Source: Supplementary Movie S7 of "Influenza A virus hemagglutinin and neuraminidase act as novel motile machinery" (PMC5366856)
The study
The authors label influenza A virus particles with a fluorescent lipid dye and follow single particles on receptor-coated glass and on cells, to ask how the viral surface proteins hemagglutinin (binds sialic acid receptors) and neuraminidase (cleaves sialic acid) affect particle behaviour after attachment.

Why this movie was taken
It takes the assay from coated glass to a real cell surface. Human erythrocytes were fixed as a monolayer on poly-L-lysine-coated glass. The virus is strain Aichi/2/68 (H3N2), labelled with R18, without the neuraminidase inhibitor zanamivir; a companion movie has the inhibitor. Single panel, greyscale: the first frame is a bright-field image of the erythrocytes, and the rest is TIRF fluorescence, where bright spots are labelled virus and cells are not stained. Scale bar 10 µm (black bar in the bright-field frame). Playback is stated as 100× real speed; images were usually taken every second for 15 min, but the exact timing of this file is unsure, many frames are repeats and no clock is printed.

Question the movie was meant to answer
How do the position, brightness and focus of virus particles on erythrocytes behave over time without the inhibitor?

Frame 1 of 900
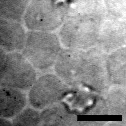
Human erythrocytes form the receptor surface here: flattened on poly-L-lysine, they pack into a near-continuous sheet of rounded-to-polygonal cells about 7–8 µm across, meeting along narrow seams. One cell near the scale bar has a knobbly, strongly refractile outline, probably a crenated or poorly spread erythrocyte. Such topography matters because TIRF excites dye strongly only within roughly 100–200 nm of the glass.

From other work, the erythrocyte membrane is rich in sialic acid, much of it on glycophorins. Each influenza hemagglutinin trimer grips sialic acid weakly, so a virion stays attached through many short-lived bonds. Neuraminidase cuts the same sugars, and with no zanamivir present it should be free to do so. Bond turnover plus receptor removal could let a particle creep, rock or detach, whereas firm multivalent binding would hold it still. Mature erythrocytes lack endocytosis and active membrane trafficking, so displacement would more likely reflect virus–receptor chemistry and thermal motion than uptake. R18 reports the viral envelope; brightness could change through height, bleaching, or dye dilution on lipid transfer or fusion.

This bright-field frame establishes only the cell layout. Virions, about 100 nm across, cannot be identified in it, and the small dark specks are not evidence of virus; binding and motion remain to be tested in fluorescence.

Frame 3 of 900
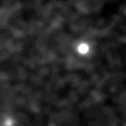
Two R18-labelled objects, presumably influenza particles, are already on the erythrocyte layer as fluorescence begins. Since the view has switched from bright-field, this shows where virus is, not that it has just arrived. If the two views are aligned, both lie on or close to seams between neighbouring cells. Virions may bind sialic acid on the cell margins there, but TIRF would also favour particles near the glass in these gaps over those on top of the cells.

The brighter object saturates the display and looks about 2.5 µm wide by the bright-field scale, far beyond a 100 nm virion. Blur and saturation probably account for much of this, so its width cannot separate a single virion from a cluster. The second is dimmer, perhaps carrying less dye or sitting higher. The faint mottling is too weak to assign to virus. One fluorescence view cannot yet reveal hemagglutinin-bound immobility or neuraminidase-dependent movement.

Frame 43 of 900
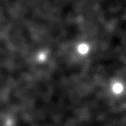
Influenza particles are probably landing from the fluid and binding erythrocyte sialic acid through hemagglutinin: two new R18-labelled objects appear, one near the right margin and later a dimmer one in the interior. Neither shows a track leading in, which favours descent into the TIRF zone over creeping along the membrane, although the marginal particle could have entered from the side. That particle brightens soon after appearing and shifts by perhaps 0.4 µm. It may be settling closer to the glass as more hemagglutinin–receptor bonds form, though arrival during an exposure could also explain the initial dimness.

The original bright particle holds its place, so active neuraminidase has not visibly mobilised it. Enough bonds may be holding it, or too few receptors may have been cut so far. The dim particle at the lower left fluctuates without clearly leaving, perhaps through small changes in height. The small shift alone cannot separate neuraminidase-driven movement from loose tethering.

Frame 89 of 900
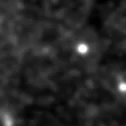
Two virus particles now creep across the erythrocyte surface while staying attached. The marginal particle advances outward by roughly 1.2 µm in small steps, and the interior one by about 1.2 µm net along a gently bending path. The original central particle and the lower-left object stay essentially in place, so stage drift cannot explain this. The marginal particle's earlier shift may have been the start of this motion.

Such persistent displacement fits hemagglutinin bonds breaking and re-forming while neuraminidase removes sialic acid, which would bias a virion toward uncut receptors. Fixation should limit receptor diffusion, making passive carriage by mobile glycoproteins less likely. Loose tethering with weak flow remains possible, and without the inhibitor comparison neuraminidase's role is inferred.

The interior particle fades almost to background as it travels, probably by climbing the cell out of the TIRF zone; R18 loss is an alternative, while bleaching alone fits poorly with the still-bright central particle. The central particle may simply hold more bonds.

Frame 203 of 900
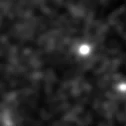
Virus particles switch between creeping and holding on the erythrocyte surface. The central particle, anchored until now, glides roughly 0.9 µm toward the interior particle, dimming by about a third, then reverses, brightens again and ends about 0.4 µm beyond its start. If the bright-field view is aligned, this path runs along a cell seam. The marginal particle stays put throughout, so this is not drift. Its earlier stability therefore did not mean permanently firm binding. Reversal argues against steady flow and, because the return nearly retraces the outward path, suggests that neuraminidase leaves enough sialic acid for hemagglutinin to rebind. A long, loose tether could probably also produce it.

The interior particle creeps about 2 µm farther, slows, brightens strongly, dims and then vanishes. Its recovery from near-invisibility makes lasting dye loss a poor explanation for the earlier fading; reversible height change over the cell contour fits better. Its disappearance may be detachment once too few bonds remain, which neuraminidase would favour, but a climb out of the TIRF zone is equally possible, since no departure track is seen. Before it goes, a faint, nearly stationary object has already appeared below the central particle, probably another virion.

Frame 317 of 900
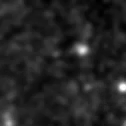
The central influenza particle shuttles along the erythrocyte surface, then probably loosens its contact or lifts away from the glass. It finishes its outward run about 0.8 µm beyond its original site, glides back by about 0.7 µm, and stays saturated until late in the interval, when it dims to roughly half within about 15 frames and shifts another 0.3 µm inward. The marginal particle stays put and remains bright, so neither general defocus nor uniform bleaching explains the loss. If neuraminidase has trimmed nearby sialic acid, fewer hemagglutinin bonds would let the virion rock or climb the cell contour; the interior particle's fading while it moved is a precedent. R18 spreading into the erythrocyte membrane remains possible, and recovery of brightness would argue for height.

As the central particle dims, another particle appears abruptly in the interior near frame 303, then fades almost to background. It lies about 4 µm from where the earlier interior particle was lost, so it is probably a new landing that has not secured a firm hold.

The faint object below the central particle persists in place through most of the interval. It was visible before the interior particle vanished, so it is a separate, loosely held virion. The lower-left object flickers without leaving, still consistent with small height changes on a tethered particle.

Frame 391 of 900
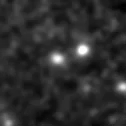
The central influenza particle has settled back toward the glass without letting go: it returns to saturation early in this interval and then barely moves. That recovery makes R18 loss an unlikely cause of its dimming and favours a brief lift or rock on remaining hemagglutinin bonds.

The particle that landed in the interior late in the previous interval probably stays on the cell. It is faint and intermittent at first, reappears about 1.3 µm nearer the central particle, then creeps roughly 1.4 µm along the cell surface, away from the central particle, brightening strongly late in the interval. This looks like a bound virion working down into the TIRF zone, probably by bond exchange aided by neuraminidase. The gap in its track leaves identity open, and a second landing is possible. The earlier interior particle is a less likely source, because it vanished more than 4 µm away. R18 dequenching by fusion could also brighten it, though influenza fusion normally needs acid.

The marginal particle stays fixed and does not brighten, so neither drift nor refocusing explains these changes. A faint object near the lower right also persists, perhaps another loosely held virion.

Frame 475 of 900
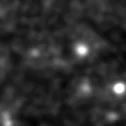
Binding states change in opposite directions on neighbouring virus particles. The interior particle fades in place, recovers slightly, then drops to a faint smear at the end. That partial recovery favours lifting or rocking on dwindling hemagglutinin bonds over steady bleaching. Neuraminidase trimming of nearby sialic acid would promote this, but detachment and a rise out of the TIRF zone look alike here.

The marginal particle, long stationary, creeps roughly 0.9 µm back inward in the second half and grows brighter, while the central one barely moves, so drift is excluded. Its reversal is a second case of a virion holding and then remobilising, as if bond exchange let it settle closer to the glass.

A faint object also emerges beyond the interior particle and, once clear, keeps to one site. Because it is already present while the interior particle still shines, it is a different virion, weakly held. It sits within about half a micrometre of where the first interior particle vanished near frame 173, so it could be that virion lowered back into view, or a new one at a favoured site. The object below the central particle brightens modestly without travelling, consistent with a small descent.

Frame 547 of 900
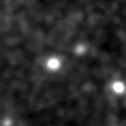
The interior influenza particle was rocking or lifting on its bonds, not detaching: from a faint smear it brightens to near saturation, dims, then recovers to saturation, wandering only about half a micrometre once it is clearly visible again. That repeated return corrects the reading of dwindling bonds and argues against dye loss, bleaching or one-way fusion dequenching. Hemagglutinin probably keeps re-gripping sialic acid while neuraminidase cuts some of it, letting the virion change height without leaving; a newly landed virion near the same site cannot be ruled out.

The central particle holds its brightness until the end, then dims with only a slight shift toward the interior one. This resembles its earlier reversible dimming. The marginal particle stays fixed and saturated throughout, so neither general defocus nor drift explains these opposite changes.

The weakly held virion beyond the interior particle fades out early, and the lower-right one flickers before disappearing. Both may have detached or risen out of the TIRF zone.

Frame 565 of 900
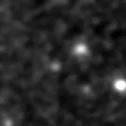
The interior influenza particle is lifting or rocking away from the glass again while apparently still held. It stays saturated briefly, drops abruptly, fades to a smear, then partly returns within about half a micrometre of its start. That return favours a virion swinging on a reduced set of hemagglutinin bonds over detachment or dye loss; neuraminidase trimming nearby sialic acid could lower the bond number, though a new arrival at the site remains possible.

The central particle brightens as the interior one falls, so the two initially change independently. Both are then faintest together before recovering. The unsaturated lower-left object does not dim with them, so a focus or illumination change is unlikely and the shared low point is probably coincidence. The central virion barely moves, consistent with height changes around a retained attachment.

The marginal particle creeps gradually outward by about half a micrometre, probably resuming bond exchange. The faint object below the central particle flickers in place, so it still looks loosely tethered.

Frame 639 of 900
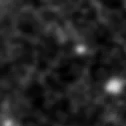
The interior influenza particle has either let go or risen beyond TIRF reach. It first regains saturation nearly in place, dims slightly, then vanishes and stays absent. The central particle is bright when it disappears, so defocus does not explain the loss. Neuraminidase trimming of its hemagglutinin-bound receptors could allow release, but its earlier returns mean detachment is still unproven.

The marginal particle reverses again and creeps inward by about 1.2 µm, its longest inward run so far. It dims sharply partway, recovers to saturation, then ends dimmer and broader. Recovery during travel suggests a virion rocking or changing height as bonds exchange, with enough sialic acid left to hold it. The central particle fluctuates, then fades toward the end with almost no displacement, so height and lateral movement can change separately.

A faint object reappears and persists near the lower right, so the earlier disappearance there may have been a lift rather than detachment; a new arrival is also possible.

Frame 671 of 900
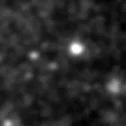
The central influenza particle is moving sideways and settling deeper into the TIRF zone while remaining attached. It brightens unevenly to saturation and shifts by about 1 µm toward the interior, mostly in the first half. This fits a rocking virion whose hemagglutinin re-grips sialic acid, with neuraminidase perhaps freeing older bonds.

The marginal particle does the opposite: it dims and becomes a broad smear with little net movement, probably by lifting on its remaining bonds. R18 loss is not excluded for it yet.

Several dim particles also emerge in the interior. The deepest stays faint and fixed for much of the interval before brightening at the end, at nearly the same place where a weakly held virion showed near frame 475. Another is conspicuous only at the end and lies within about half a micrometre of where the interior particle was lost near frame 600, so it is the better candidate for that virion returning. Recurrence at old sites suggests retained virions descending or tightening their contact, although new arrivals are possible. A small focus change could add to the final joint brightening, but the marginal particle does not share it.

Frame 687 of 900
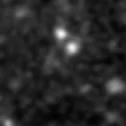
An influenza particle has probably just landed beside the central one, about 4 µm away and clearly separate, with no track or gradual emergence before it. That abruptness favours arrival from the fluid over a virion working down the cell, although a quick swing of the lost interior particle back toward the glass is possible. It appears only at the very end, so firm hemagglutinin binding is not yet shown. The central particle does not dim as it appears, which argues against a cluster splitting.

The central virion keeps creeping inward, by about 0.7 µm, while it dims from saturation and then partly recovers. It started before the newcomer appeared, so that neighbour did not trigger it; bond exchange with neuraminidase trimming fits better. The marginal particle stays dim, broad and nearly fixed, which excludes drift.

The deepest particle, which had just brightened, fades away in place, and the one at the lost interior particle's old site flickers without strengthening. Neither contact was lastingly tightened; each virion has risen or detached.

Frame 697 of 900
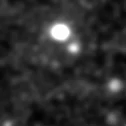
The newly landed influenza particle stays on the erythrocyte, so hemagglutinin has probably held it since arrival, and it may be settling deeper into the TIRF zone. Over about ten frames it brightens step by step to heavy saturation, roughly fivefold, while shifting by only about half a micrometre. If the excitation field decays over 100–200 nm, that rise would need a descent of about 160–320 nm, more than a virion's width. Adding hemagglutinin bonds alone would probably not bring the envelope that much closer; sliding down the cell contour could.

The central particle, still resolved about 4 µm away at first, fluctuates but shows no matching rise or lasting loss, so neither refocusing nor dye passing between the two explains the brightening. R18 dequenching by fusion or a further virion joining it could, though fusion normally needs acid. Its growing width mainly reflects saturation, since its flanks keep the shape of a dimmer particle; this gives no evidence of dye spreading into the membrane.

The marginal particle stays nearly fixed and becomes slightly more compact, a modest return toward the glass that makes its earlier dimming less likely to be dye loss.

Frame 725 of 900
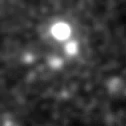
Several influenza particles probably draw closer to the glass within one patch of erythrocyte surface, each on its own schedule. One, already faint just inward of the bright pair and close to where the earlier interior particle was lost, brightens over the first half with almost no travel, then fluctuates near that level. That fits a bound virion descending or tightening its hemagglutinin contact better than a fresh landing. Farther inward, another emerges midway and strengthens in place, either a slow settler or a new arrival. Late in the interval a further faint particle appears well below the pair. The lower-left object does not brighten, so stronger illumination is unlikely to have revealed them.

The central virion, the dimmer member of the pair, nearly fades, then recovers to saturation about half a micrometre inward of its start. It fades while the inward particle brightens, so refocusing cannot explain both; a reversible lift on retained bonds can. Neuraminidase could aid this by trimming receptors, but rocking alone would suffice.

The heavily saturated virion barely moves, showing firm retention, though saturation would hide modest height changes. The marginal particle fluctuates in place and ends dimmer and broader, so its recent return toward the glass did not last.

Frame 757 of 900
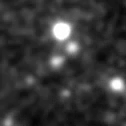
The marginal influenza particle has swung or settled back toward the glass on retained hemagglutinin bonds. It stays dim and broad through the first half, then sharpens to compact saturation late in the interval, with only about 0.3 µm of outward shift. This recovery makes lasting R18 loss, which I had left open for it, unlikely; a reversible height change fits better, although fusion dequenching could also brighten dye.

The farthest inward virion does the opposite. It brightens nearly to saturation, then fades almost in place and is gone before the marginal one peaks, so refocusing cannot explain both. Its approach to the glass did not secure a lasting contact; neuraminidase trimming may have helped release it, but a lift out of TIRF range looks the same.

The dimmer member of the central pair drops sharply and then partly recovers in place, while the particle just inward of it fluctuates without leaving. The heavily saturated virion barely moves. Retention and height therefore still vary particle by particle on the same cell layer.

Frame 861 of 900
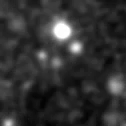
An influenza particle is creeping across the erythrocyte surface toward the central pair while its height keeps changing. It emerges faintly inward of them, brightens, nearly disappears around the second half, then shines clearly again, having advanced roughly 1.8 µm in one general direction. That progress through the faint phase suggests hemagglutinin bonds turning over without full release, with neuraminidase probably clearing sugars along the way. It may be the farthest inward virion returning, but the near-gap leaves identity open.

The dimmer pair member, the old central virion, shuttles along nearly one line: outward by about 1.1 µm, back by about 1 µm, then outward again by 0.7 µm. That is repeated travel, not only rocking, and its retracing suggests either enough uncut sialic acid along the path or confinement by the cell edge. The virion just inward of it fades and recovers repeatedly almost in place, so it looks like rocking. The marginal particle regains saturation, then ends dim and broad, so its settling did not last. Several particles dim together late, perhaps partly through focus, but the pair member then recovers without the marginal one.

The faint virion below the centre is lost early, by release or lifting, while the heavily saturated one holds.

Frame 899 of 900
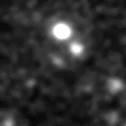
Virus particles are still exchanging and rocking on their hemagglutinin bonds as the movie ends, with no shared final state. The particle that had been creeping toward the central pair dims abruptly, reappears about 1 µm behind its last position for some ten frames, and is invisible at the end. My picture of steady one-way progress therefore looks too simple: if this is the same virion, it backtracks, so enough sialic acid probably remains for re-gripping. Release is possible, but it has faded and returned before.

Deeper inside, a faint virion sharpens, drifts roughly 0.8 µm, then dims slightly, a brief approach to the glass. The dimmer pair member wobbles within about 0.4 µm and ends saturated, while its inward neighbour smears and recovers without leaving. The heavily saturated virion holds still and the marginal one stays broad and dim, which argues against drift or refocusing.

Retention, rocking and short excursions thus coexist on one surface. In the companion movie with zanamivir, bound particles mostly keep their places, which supports a neuraminidase contribution to the sideways travel seen here.

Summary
Influenza particles probably hold the fixed erythrocyte membrane through many weak hemagglutinin–sialic acid bonds. Active neuraminidase should cut some of these receptors, allowing bonds to be exchanged without full release; on receptor-coated surfaces such binding is nearly irreversible when neuraminidase is blocked, whereas active neuraminidase drives rolling [PMC6107293]. I give frame numbers because real times are uncertain. Bright-field frame 1 shows the cell sheet. R18-labelled objects are present by frame 3, and others appear by frame 43. By frame 89 two have crept about 1.2 µm, and by frame 203 the central one has moved out and back. A new interior particle appears abruptly near 303. From about 317 to 671, individual particles repeatedly dim, vanish or recover, probably by rocking or changing height within the TIRF field. The central particle has crept inward by frame 687, when a neighbour appears abruptly; this newcomer brightens roughly fivefold by 697 and is then largely stationary. The marginal particle ends roughly 1.9 µm inward of its frame 203 position. Pausing, reversal and rocking continue to frame 899.

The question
The movie answers it largely by description. Without inhibitor, some attached particles creep, pause and reverse; the central one covers a range of about 3.7 µm. Brightness and sharpness change independently between neighbours. Movement is clear by frames 89, 203 and 639; changing brightness and blur are shown around 391, 565, 671 and 757. The marginal and central particles become lastingly broader while the lower-left one does not. Opposite changes in neighbours rule out drift or global refocusing as the main cause. Not all particles are mobile: the lower-left object stays near one site, and the heavily saturated one holds from 697 to 899. TIRF cannot separate lifting from release, and saturation hides some changes. In the zanamivir companion movie, five tracked particles moved only about 0.1–0.3 µm (root mean square) over 100 frames, against about 0.6–0.8 µm for the marginal and central particles here, and the smaller ones kept their sharpness. That supports a neuraminidase role in sideways travel, from one field per condition. Slow fading and some flicker of faint particles also occur with the inhibitor, so flicker alone does not report neuraminidase.

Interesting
If bright-field and fluorescence are aligned, most bright particles lie near cell seams, and the central one shuttles along a seam throughout; few other placements of its track fit seams as well. The first interior particle, however, crosses a cell body. Cell edges could guide motion, but TIRF bias or binding to exposed poly-L-lysine could mimic this. Confidence is moderate for the association, low for guidance; a membrane stain, cell-free poly-L-lysine control and three-dimensional tracking would test it.

Faint particles recur near the same sites: one interior position at 565, 697 and 899, and a deeper one at about 150, 475 and 671. This could mean retained virions swinging on a few bonds, or favoured landing sites. Confidence is moderate for recurrence, low for identity; sparse, differently coloured viruses and continuous tracking would tell.

The newcomer brightens heavily by 697 and then hardly moves. Closer contact could strengthen binding, but a fivefold rise is large for bond tightening alone, so aggregation or R18 dequenching is possible. Confidence is low; unsaturated imaging, multi-angle TIRF and a content-release marker would separate these.

